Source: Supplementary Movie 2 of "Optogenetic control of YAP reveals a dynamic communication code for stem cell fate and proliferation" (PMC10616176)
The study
The authors engineer mouse embryonic stem cells (E14) so that the transcriptional regulator YAP can be manipulated with light, and ask how YAP level and timing affect target genes, cell fate and proliferation. The cells lack their own YAP and instead carry a doxycycline-inducible YAP fused to a SNAP-tag and to LEXY, a tag built on a blue-light-sensitive LOV2 domain and designed to let light influence where the protein sits in the cell. Expression varies from cell to cell.

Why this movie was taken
It is a test of the optogenetic tool. Single grey-scale panel of confocal time-lapse images; brightness reports LEXY-YAP, made visible through the SNAP-tag (stained with a far-red dye, JF646, according to the general methods). A blue rectangle appears in the frame during blue-light illumination phases, whose durations vary. The printed clock runs from 0.0 to 597.5 min over 240 frames, which works out to about 2.5 min per frame. Scale bar 20 µm.

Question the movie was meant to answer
Does the distribution of LEXY-YAP within cells change with blue light, and if so how, how fast and how repeatably?

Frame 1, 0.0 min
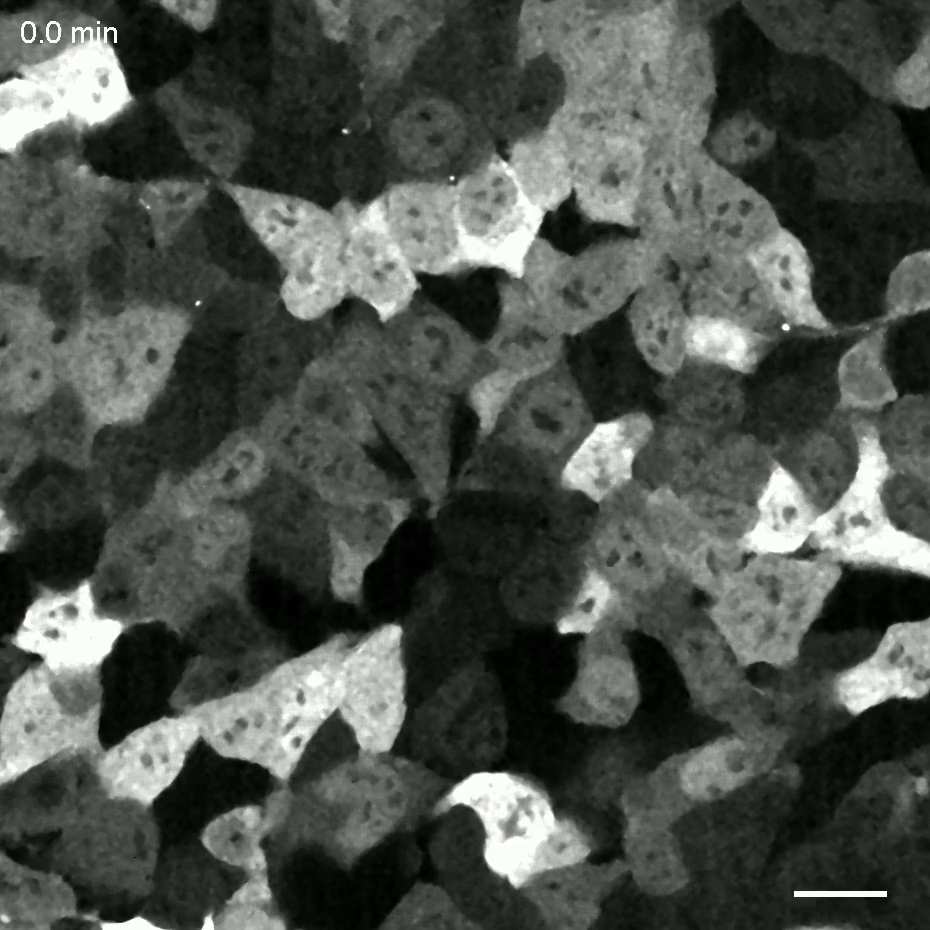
These mouse embryonic stem cells, packed into a contiguous colony, have only an engineered YAP, so the SNAP-tag signal reports where LEXY-YAP sits. YAP normally shuttles between compartments: in fibroblasts, Hippo-pathway phosphorylation shifts it to the cytoplasm mainly by speeding CRM1 (XPO1)-dependent export rather than by blocking import (PMC6035388), while in the nucleus it works with TEAD factors to drive transcription. In other work, LEXY's LOV2 domain hides a nuclear export signal in its Jα helix in the dark; blue light unfolds the helix, CRM1 can bind, and the protein leaves the nucleus until LOV2 relaxes back (PMC4748110). The experiment asks whether light shifts this import-export balance for YAP, and how fast and repeatably.

No illumination marker is shown, so this is the state without blue light. LEXY-YAP occupies both compartments, with many nuclei close in level to their cytoplasm and recognisable mainly by dark, probably nucleolar, patches that exclude the protein. A few cells hold visibly more in the nucleus, such as the rounded cell and the elongated one below it in the close-up, while at least one very bright cell has a nucleus dimmer than its cytoplasm. Expression ranges from nearly undetectable to saturating, so each cell's nuclear-to-cytoplasmic contrast is the useful readout, rather than its overall brightness.

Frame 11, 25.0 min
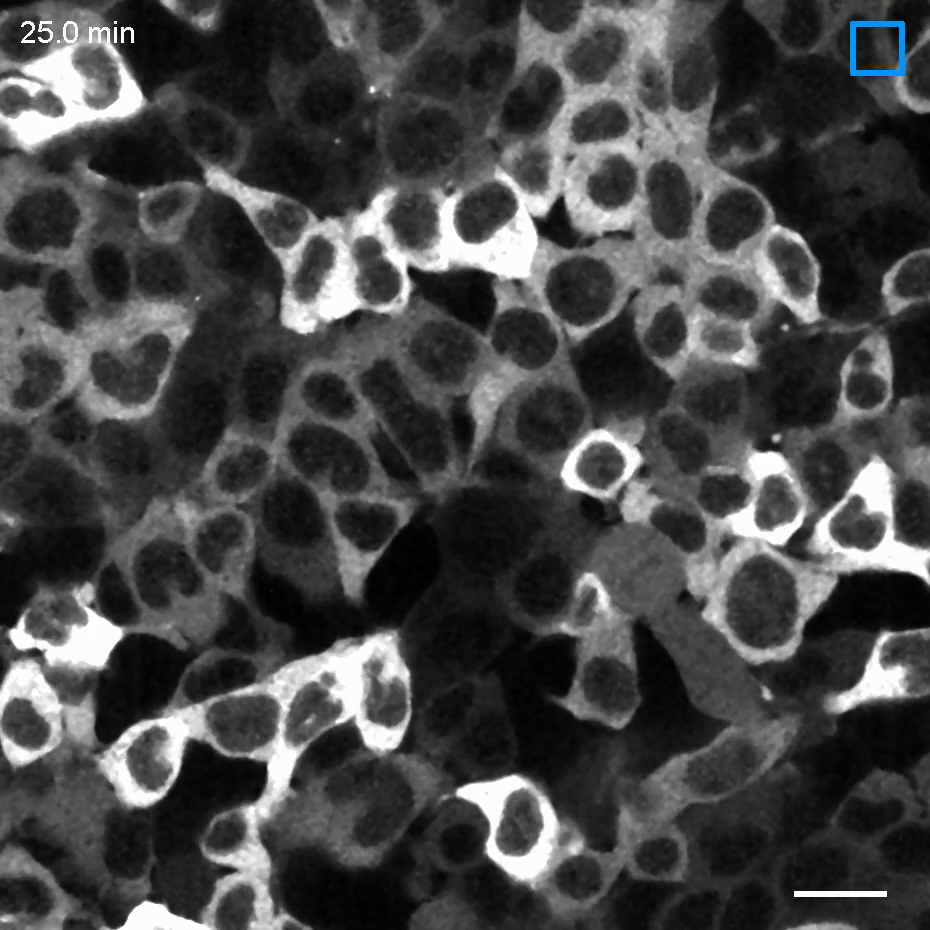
Blue light drives LEXY-YAP out of the nucleus, and the cells have now done this twice. With the illumination marker on at 5 min, nuclei across the colony were already dark, at roughly a quarter to a third of their cytoplasm, while the cytoplasm had brightened. That reciprocal shift means relocation rather than degradation, consistent with the unmasked export signal engaging CRM1 and export outrunning import. With the light off, nuclei had partly refilled by 12.5 min and neared their starting state by 17.5–20 min, though some bright cells kept a cytoplasmic excess. Return thus looks slower than export, probably combining LOV2 relaxation with nuclear import. Under renewed light at 25 min, nuclei are depleted again. High and low expressers respond in proportion: bright cells keep more nuclear protein in absolute terms but the same fraction of their cytoplasmic level, so export is not visibly saturated by expression.

Two neighbouring cells in the central-right colony, one rounded and one elongated, had dark nuclei under the first light but are now uniformly filled. They have probably entered mitosis: without a nuclear envelope, export cannot create a gradient.

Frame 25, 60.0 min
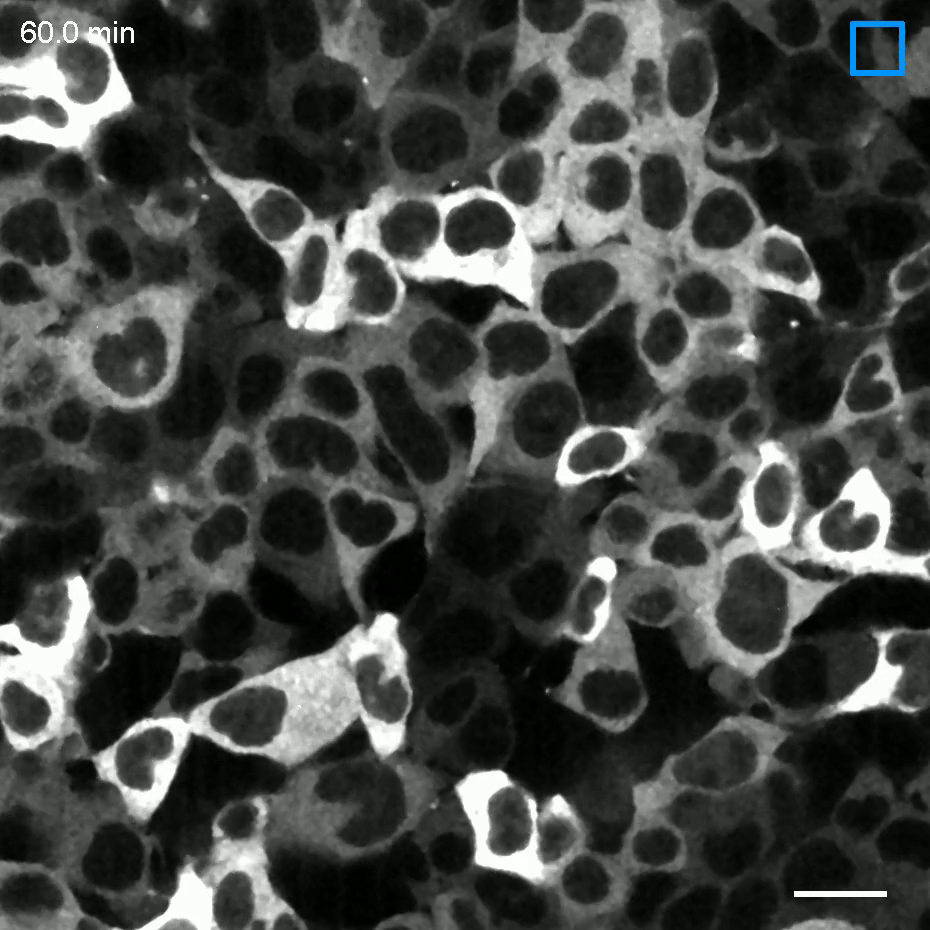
LEXY-YAP completes another round trip, showing that light repeatedly resets an import-export balance rather than damaging the protein or nucleus. Under continued light, nuclei empty further between 25 and 30 min. In the dark they hold about half the cytoplasmic level at 37.5 min and about 80% at 42.5–45 min, leaving dark, probably nucleolar, spots; one very bright cell still keeps a dimmer nucleus. Refilling is still going on when it is cut short: at 47.5 min, before the marker returns, nuclei dip by a few per cent while cytoplasm rises, as they also did at 22.5 min. Export therefore seems to begin shortly before the first marked frame. With light back, nuclei are strongly depleted by 50 min and remain so at 60 min.

Dividing cells support the envelope requirement. In the lower-left colony, a cell loses its dark nucleus between 25 and 30 min despite light, rounds up, and is replaced by two small cells by 55 min, whose nuclei are beginning to exclude LEXY-YAP. The earlier central-right cell also appears to have yielded two daughters with depleted nuclei. A bright neighbour loses its dark, lobed nucleus between 55 and 60 min, probably through envelope breakdown.

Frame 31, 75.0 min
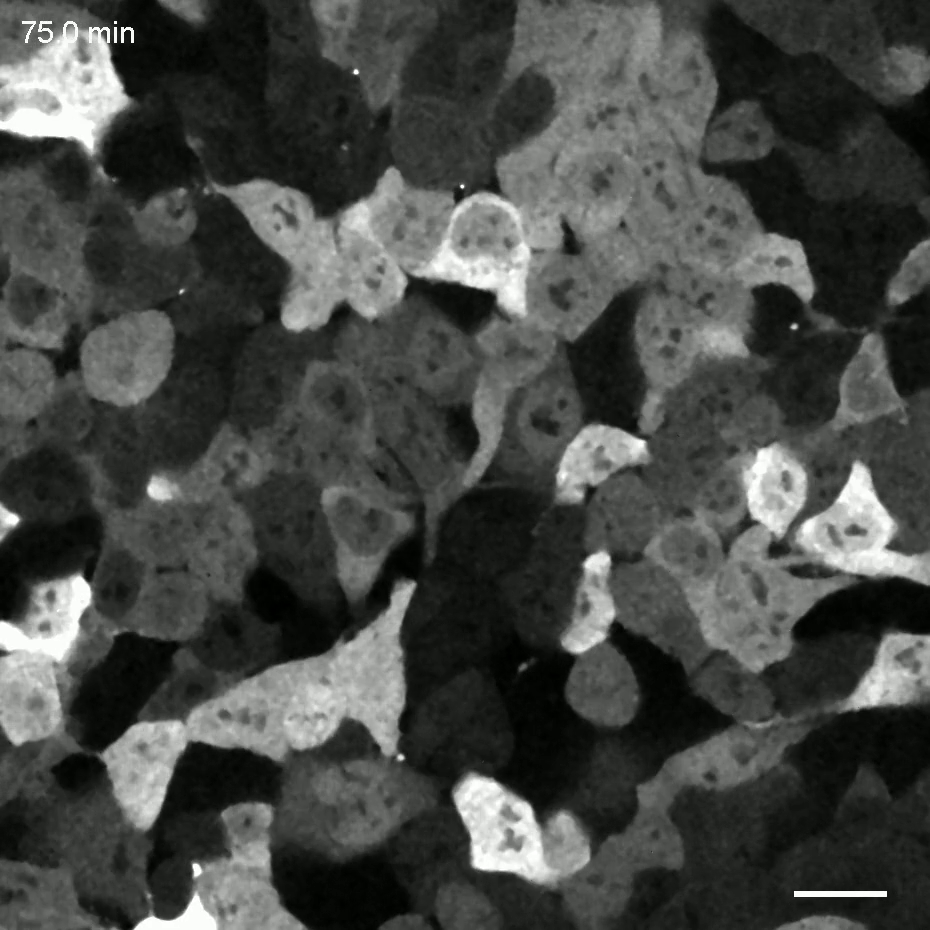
With the light off, LEXY-YAP refills the nuclei for a third time, and the closely spaced frames now resolve the kinetics. Nuclei hold about a quarter of their cytoplasmic level at 62.5 min under light, nearly 40% at 65, about 70% at 70 and 85% at 75, so half of the return takes about 5 min and it is still slowing toward its end. Cytoplasm dims as nucleoplasm fills, leaving the probable nucleoli as dark spots. In HEK cells another LEXY cargo needed about 15 min for full return, ascribed to LOV2 relaxing in the dark (PMC4748110), so the photoswitch and YAP's own import could both set this pace. The very bright cap-shaped cell still keeps a cytoplasmic excess, as does a dimmer cell with a notched nucleus, so expression level alone does not explain incomplete return.

Two cells behave differently: the large cell on the colony's left and one in the lower centre-right become uniform between 62.5 and 65 min, while neighbouring nuclei remain dim, then round up without visible nucleoli. They have probably entered mitosis, with envelope breakdown mixing the compartments faster than import can.

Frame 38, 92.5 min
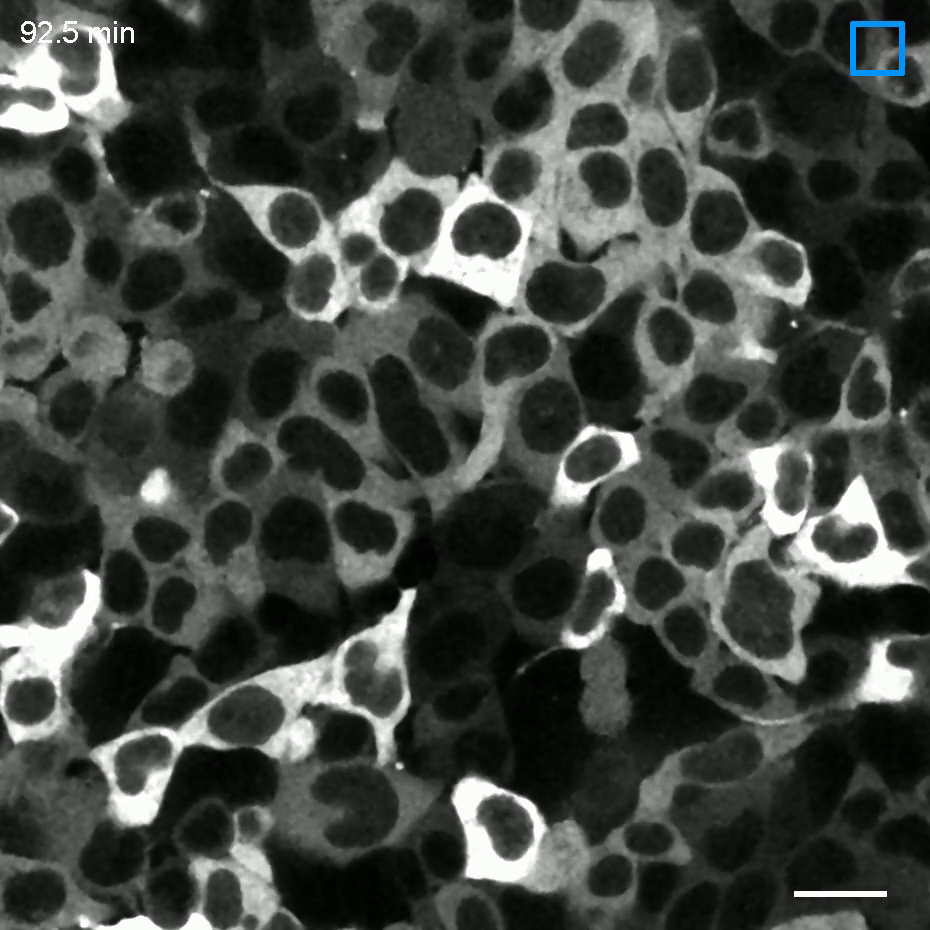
Renewed blue light tips LEXY-YAP back toward export, and the cells clear most of their nuclear pool between 77.5 and 80 min, faster than the previous refilling. At 80 min many nuclei still hold a faint, mottled remainder; by 85 min it has thinned, so the dark nucleoli no longer stand out from the nucleoplasm. Nuclei then stay low to 92.5 min, suggesting a steady state in which export exceeds but does not abolish import. The cap-shaped bright cell also empties its nucleus strongly, so its incomplete dark refilling probably reflects weak import or residual export rather than a failure to respond to light.

The two rounded cells remain uniform under light, and their divisions now confirm the mitosis reading. The left one divides between 85 and 87.5 min into two daughters that still lack clearly depleted nuclei at 92.5 min, probably because their nuclear envelopes and transport are still being restored. The lower one elongates and constricts at 92.5 min, as in cytokinesis.

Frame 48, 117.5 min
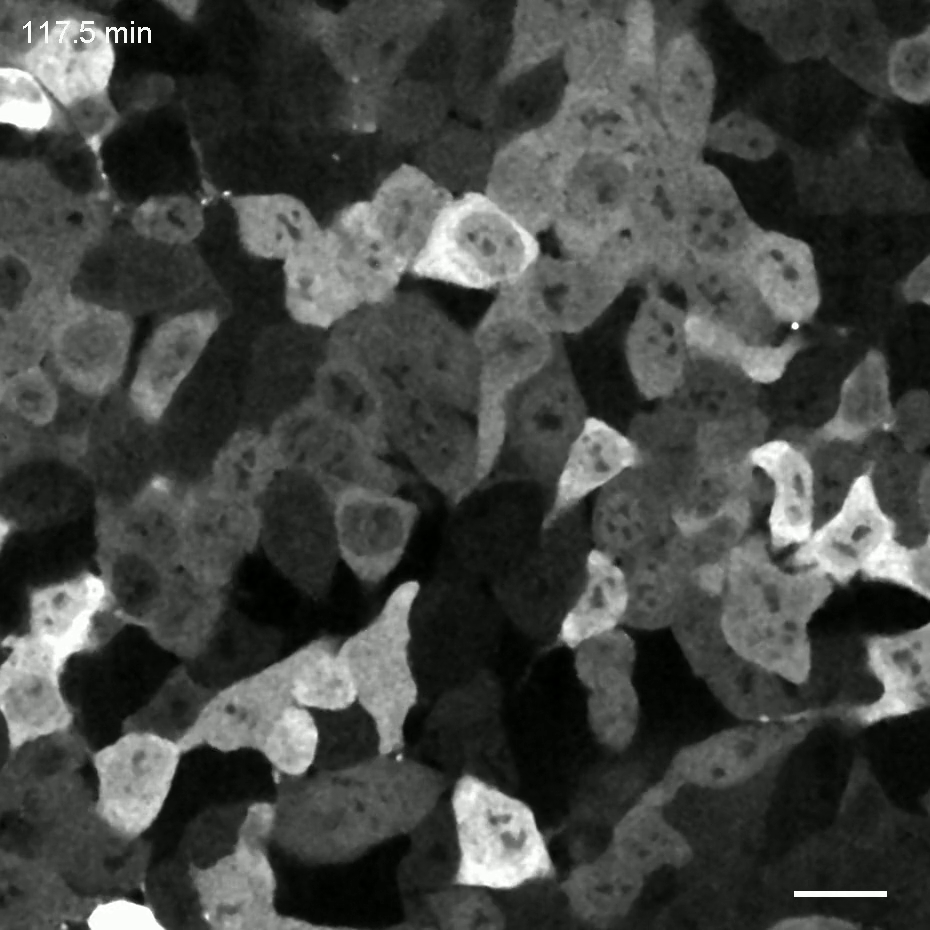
Blue light holds LEXY-YAP in an export-dominated steady state for at least 25 min, then nuclear import restores the balance once light ends. Nuclei remain depleted through 105 min with no sign of escape. At 110 min, in the dark, refilling has begun; by 112.5 min nuclei reach about half the cytoplasmic level, with nucleoli reappearing as dark patches, and by 117.5 min about 80%. This time course matches the one after the 15-min exposure, so prolonged export has not noticeably impaired the import route or the tagged protein.

The very bright cell and the dimmer one with the notched nucleus again keep a cytoplasmic excess, while another bright cell in the close-up equalises. This repeated difference suggests a cell-specific import-export balance, perhaps set by Hippo signalling or cytoplasmic anchoring.

The left-hand daughters regain dark nuclei under light by about 95–97.5 min, roughly 8–10 min after division, supporting restored envelopes and transport. Once the light is off they refill about as fast as the rest of the colony. The lower dividing cell separates into two daughters.

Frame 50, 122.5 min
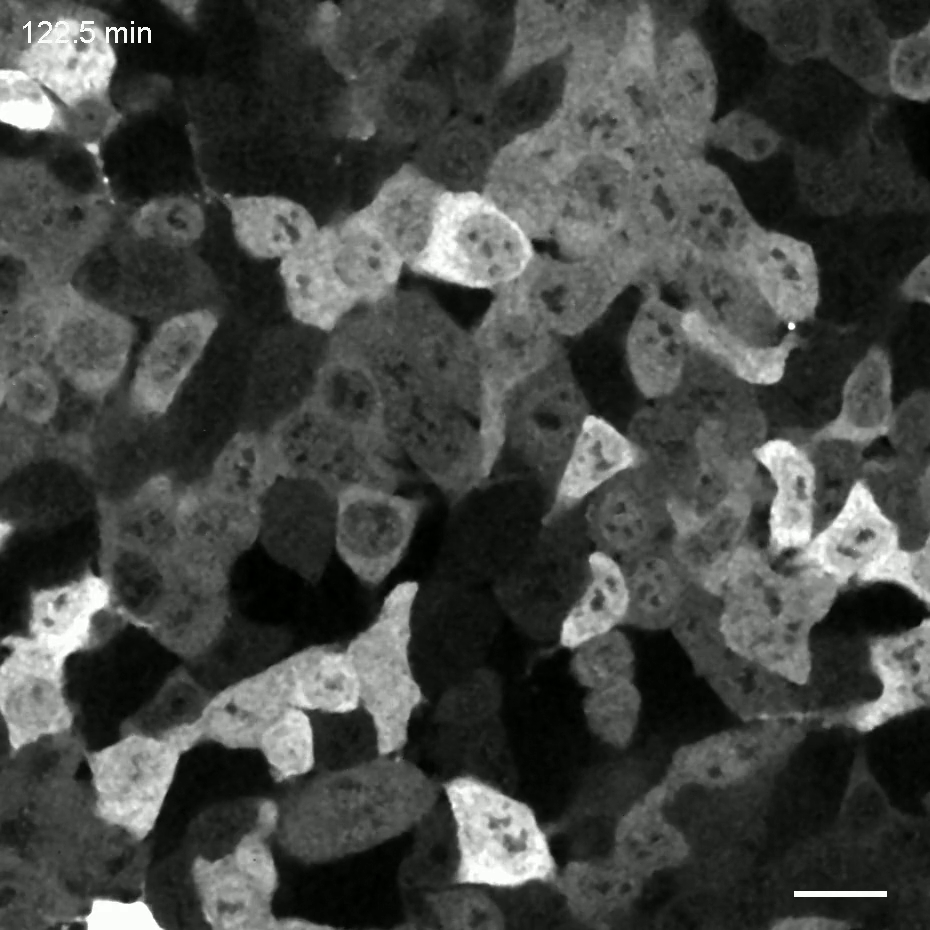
LEXY-YAP comes close to its dark-state balance and then starts to turn back. Nuclei fill a little further to 120 min, to about 85% of their cytoplasm, so return was nearly but not quite complete at 117.5. Even with LEXY's export signal hidden, YAP does not concentrate in nuclei, which suggests that its import is matched by return to the cytoplasm. The very bright cell and the dimmer one with the notched nucleus still keep a larger cytoplasmic excess than most.

At 122.5 min, with no marker yet shown, almost all nuclei dim by a few per cent and become better outlined, while the cytoplasm brightens slightly. Such a reciprocal shift is not what focus alone would produce, and the same dip came just before the marker at 22.5, 47.5 and 77.5 min. The blue light has therefore probably just come on, and this is the first trace of export.

The two lower centre-right daughters now show distinct nuclei with small dark spots, probably reassembling nucleoli, although early export may also help reveal them.

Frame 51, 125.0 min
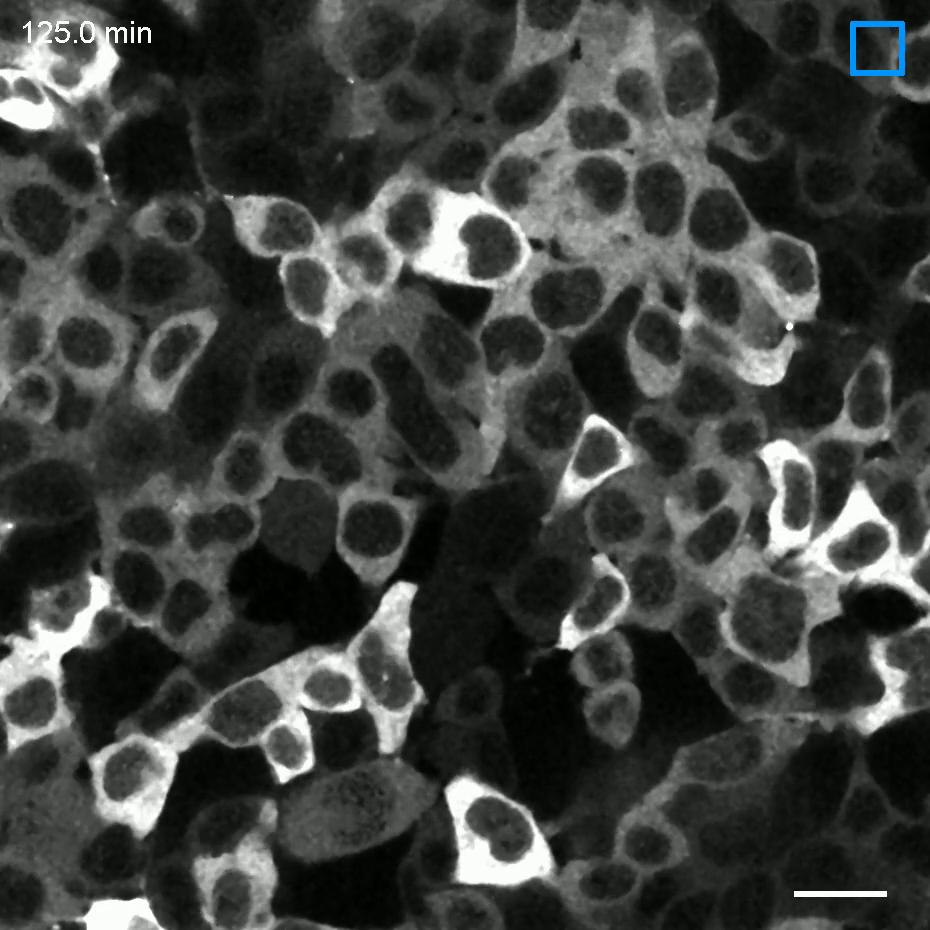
Blue light again switches LEXY-YAP to net export, and within one 2.5-min interval most cells lose the bulk of their nuclear pool. Nuclei that matched the cytoplasm become dark and sharply bounded, while the cytoplasm brightens. The gain is striking in the triangular and rod-shaped bright cells, probably because a large nucleus empties into a thin cytoplasmic rim. Nucleoli largely lose contrast as the surrounding nucleoplasm clears, and a faint mottled remainder suggests export is not quite complete. The very bright cap-shaped cell and the notched-nucleus cell deplete too, so their dark-state asymmetry leaves export capacity intact.

The exceptions are informative. A dim, rounded cell near the centre-left stays uniform with no visible nucleus, probably mitotic. The large oval cell in the lower colony shows only weak, speckled central dimming; slower export or early mitosis are possibilities. The two lower centre-right daughters now partly exclude LEXY-YAP from their nuclei, supporting re-formed envelopes and working export.

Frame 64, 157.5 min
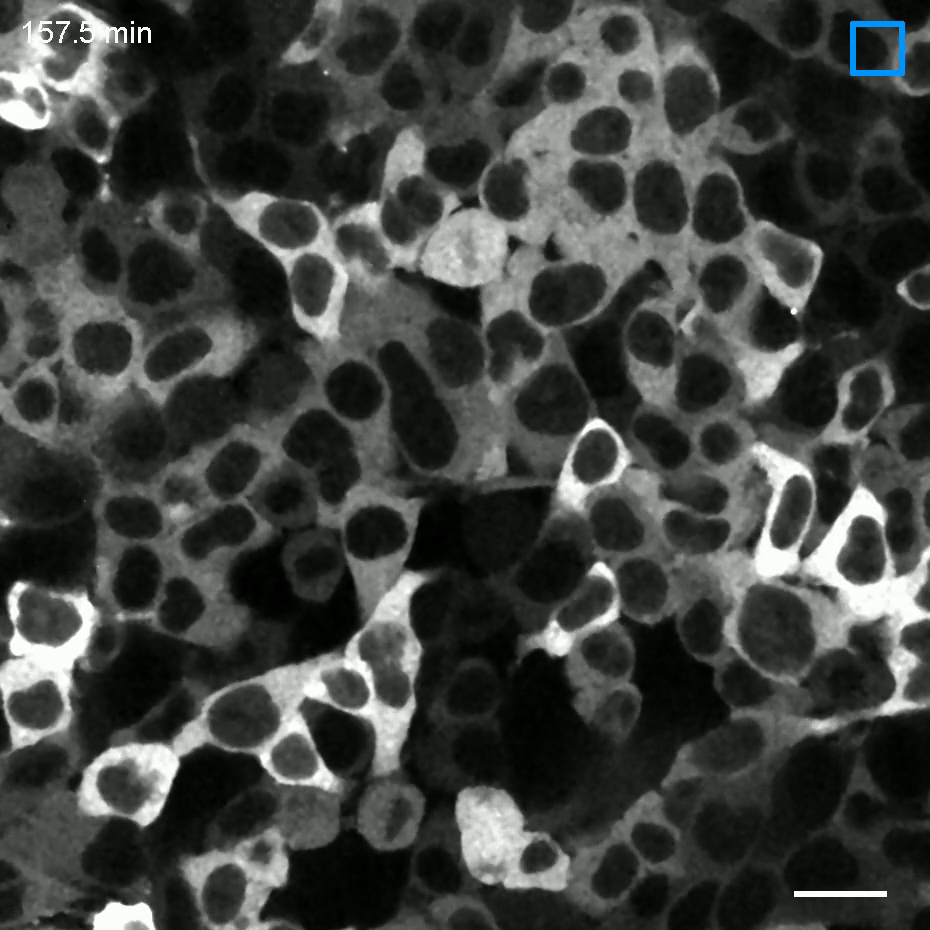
Under sustained blue light, LEXY-YAP settles into a deeper export-dominated steady state. By 130 min most nuclei have lost the mottled remainder seen at 125 min, and they stay dark and sharply bounded to 157.5 min. This fits rapid initial export followed by a short tail, with no escape over about 30 min. The large nucleus in the close-up keeps more residual protein, so the balance point still varies between cells.

Mitosis is the exception. The large oval cell becomes uniform by 130 min, supporting early mitosis over slow export; it rounds up and yields two daughters by 147.5 min, one with a dimmer nucleus at 157.5 min. The centre-left rounded cell has probably also divided, leaving small cells with dark nuclei. Two very bright cells lose strongly depleted nuclei despite continued light: the lower one by 140 min, the cap-shaped one by 147.5 min. Their cytoplasm dims as LEXY-YAP spreads throughout the cell, as expected after envelope breakdown. The lower one is elongated and indented at 157.5 min, possibly beginning division.

